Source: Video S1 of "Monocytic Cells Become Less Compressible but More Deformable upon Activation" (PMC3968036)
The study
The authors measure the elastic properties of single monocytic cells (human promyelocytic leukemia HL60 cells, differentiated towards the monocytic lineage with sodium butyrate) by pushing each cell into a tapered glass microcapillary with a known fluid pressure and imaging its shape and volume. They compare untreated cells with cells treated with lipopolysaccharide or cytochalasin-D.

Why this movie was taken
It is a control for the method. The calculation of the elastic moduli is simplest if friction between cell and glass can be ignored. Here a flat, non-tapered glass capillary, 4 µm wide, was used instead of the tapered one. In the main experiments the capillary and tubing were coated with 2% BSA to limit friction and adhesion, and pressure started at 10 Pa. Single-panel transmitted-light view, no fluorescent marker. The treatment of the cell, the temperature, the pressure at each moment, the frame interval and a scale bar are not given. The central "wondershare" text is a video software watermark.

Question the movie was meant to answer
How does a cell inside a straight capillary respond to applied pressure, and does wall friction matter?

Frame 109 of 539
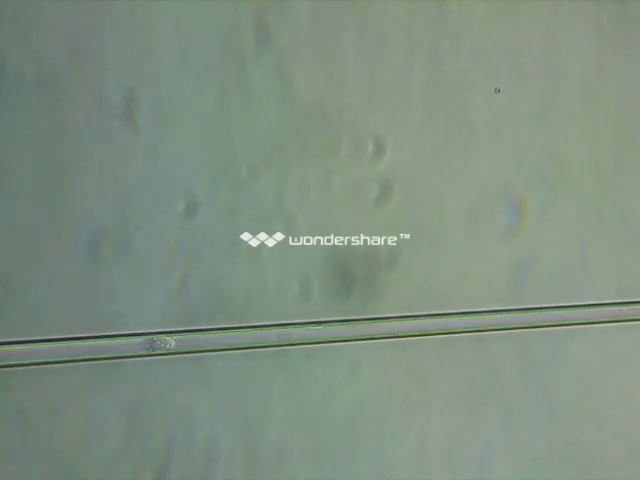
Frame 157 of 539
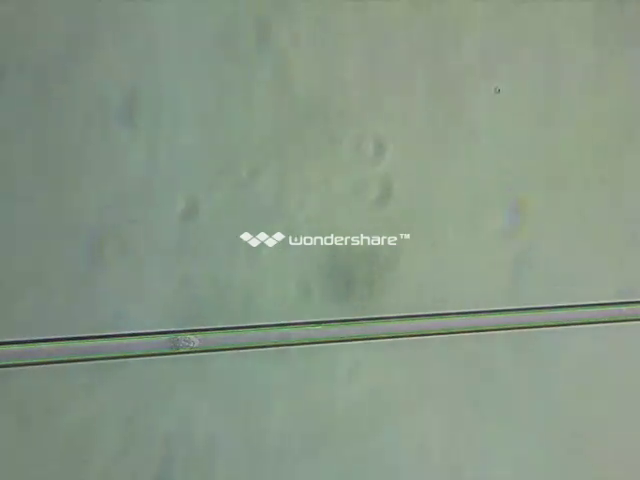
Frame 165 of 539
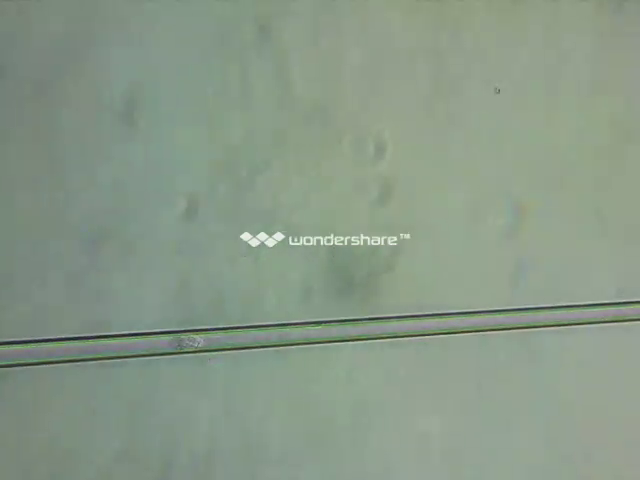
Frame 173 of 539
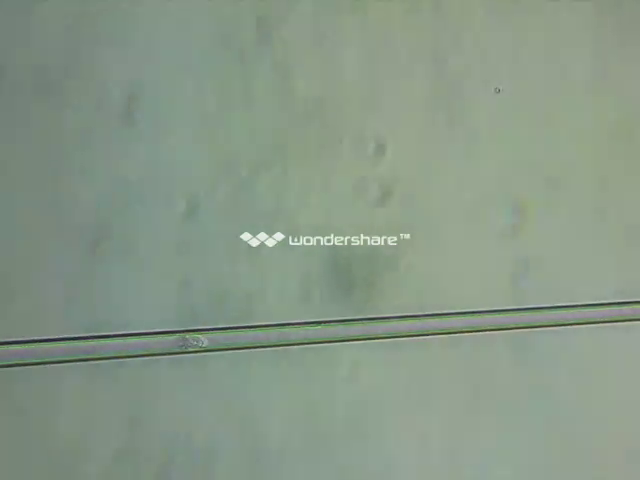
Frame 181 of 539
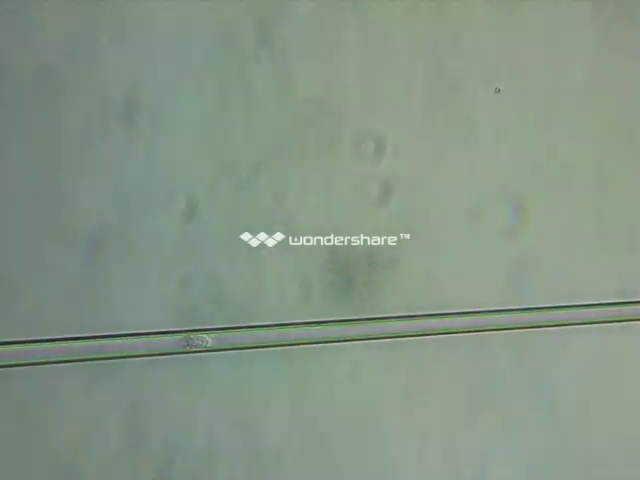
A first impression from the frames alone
The cell slows as the capillary outline narrows, so the control may be slightly tapered. Seen: the two edges of the capillary converge along the whole visible length, by about 8% between the cell's first and last positions. The cell's pace is nearly constant to about frame 417 and then falls to about five-sixths of its mid-run value. Inference: a sealing plug carried by a constant flow should speed up as the bore narrows. If the bore shrinks in proportion to the outline, its cross-section falls by about 15%, so the volume swept per frame drops by roughly 30%, more than the speed alone suggests. Either the cell's resistance to passage rises with confinement, the driving pressure falls, or fluid leaks past the cell. The first would mean that friction or slight wedging is not constant in the movie meant to show it can be ignored. What is measured is the outline, not the bore, and refraction or a tilted capillary could make the outline converge.

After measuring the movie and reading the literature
The "straight" control capillary tapers; cell slows late
In the one film meant to show a white-blood-cell-like cell sliding without noticeable friction through a straight glass tube, the tube's outline narrows by 9-11% along the cell's path and the cell becomes longer and thinner; it also slows near the end, but for most of the run its speed did not follow the narrowing, so the cause of the slowing is unknown.

What cannot be tested comes first. There is one cell, one direction, one movie, and no pressure log, timestamps or direct view of the bore. The one available test of the first reader's cause, whether speed follows width, went against it for most of the run.

The control asks whether a cell in a straight tube moves under the smallest pressure used, so that wall friction can be left out of the elastic moduli. It does move and does not stop; the paper says no more.

The observation is right. The outline narrows in fixed geometry, by 9% (outer edges) to 11% (dark lines) between the cell's first and last positions. The cell travels at 0.540 px/frame in mid-run, 0.458 after frame 417 and 0.41 at the end, front and rear together.

Is the bore narrowing too? The cell suggests so. Its internal texture stretches 7% along the tube, in 8 of 8 successive intervals, and thins 6-8% across it. A synthetic undeformed cell carried along the same path shows neither, and stretched or thinned synthetics are recovered. Against this, the smallest window shows little thinning, though it also fails its control; the edge-based length is noisier; and creep under load could mimic part of it, because time and position rise together. I put a tapered bore at about 85% for this one tube.

Why it slows is open. The outline narrows steadily, yet over frames 120-360 speed tends if anything to rise with narrowing (rank correlation with width -0.48, 12 windows). Only after 360 do both fall together (8 windows). Over the whole run, 12 of 19 steps are slower. Something else therefore changes speed by about 10%. Pressure drift is a natural candidate, since 10 Pa is 1 mm of water, but it was not recorded. A gradual change of acquisition interval is also possible; repeated frames are not.

If squeezing matters, friction is still not required. A taper pushes back on an elastic cell, as in the method itself and in a related tapered-channel study. With the paper's moduli the shape change gives 0.4-3.8 Pa of back pressure, from negligible to a third of 10 Pa, on assumed pressure, treatment and contact length.

The taper is about 1.5% per cell length, roughly a tenth of that in Figure 2 by eye. The authors' narrow claim stands. The word "non-tapered" is probably not exact, and this movie cannot exclude a resistance that grows with squeeze. That is a modest caveat and changes no reported number directly.

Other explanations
1. Driving pressure drifts or fluctuates (about 45%). For: the early dip and recovery do not follow width, so something else changes speed by about 10%; 10 Pa is 1 mm of water, so 0.15-0.25 mm would do (inference). Against: nothing measured; no pressure log.
2. Uneven acquisition interval (about 15%). Repeated frames are excluded from frame 121 on, and cell-local frame difference falls smoothly from 4.5 to 3.9 with speed. A gradual change of interval would look identical and is not excluded.
3. Leak past the cell increasing (about 5%). The cell fills the visible channel throughout; a thin film cannot be resolved.
4. Wall friction or adhesion rising (inside the 30% for confinement, about 10%). Smooth motion with no stops; not needed, not excluded.
5. For the taper itself: outline narrows through refraction or focus only, with a constant bore (about 15%). Against: axial lengthening and thinning of the cell. For: the bore was not imaged and creep could lengthen the cell.

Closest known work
Nearest opened: PMC9076943 (keyword passages). Cells in channels tapering at about 2.5 degrees advance and deform until compression balances the hydraulic force; friction coefficient 0.008, friction under 10% of drag. Same: advance into a narrowing, lubricated channel with elastic push-back. Different: deliberate and steeper taper, other cells; the passages read give the balance, not a speed profile.
PMC3968036 (source, opened): same movie; motion at 10 Pa and the frictionless balance; no taper or slowing mentioned.
PMC10048562 (keyword passages): same technique on hydrogels; only the reference list matched.
PMC4778142 and PMC3603890: search openings only, not opened; constriction transit, not this control.
What is left as new: only that this particular published control is itself slightly tapered, with a cell that stretches along it.

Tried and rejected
Drift or zoom as source of convergence: none. Repeated frames: none from frame 121 on. A free particle appearing near frame 400 as a clock: too erratic, by eye. Speed as a simple function of width: contradicted for frames 120-360. Constant-flow sealing plug: predicts 16-17% faster by the end, opposite to what is seen. Inner-edge width as bore measure: pixel-stepped and upset by a fixed mark near x 320. Narrow 4 px window for cell thinning: fails its own null. Volume loss of the cell: axial times transverse squared gives 0.92-0.94 in the 6-8 px windows, but rounded ends and analysis bias are of similar size, so no claim.

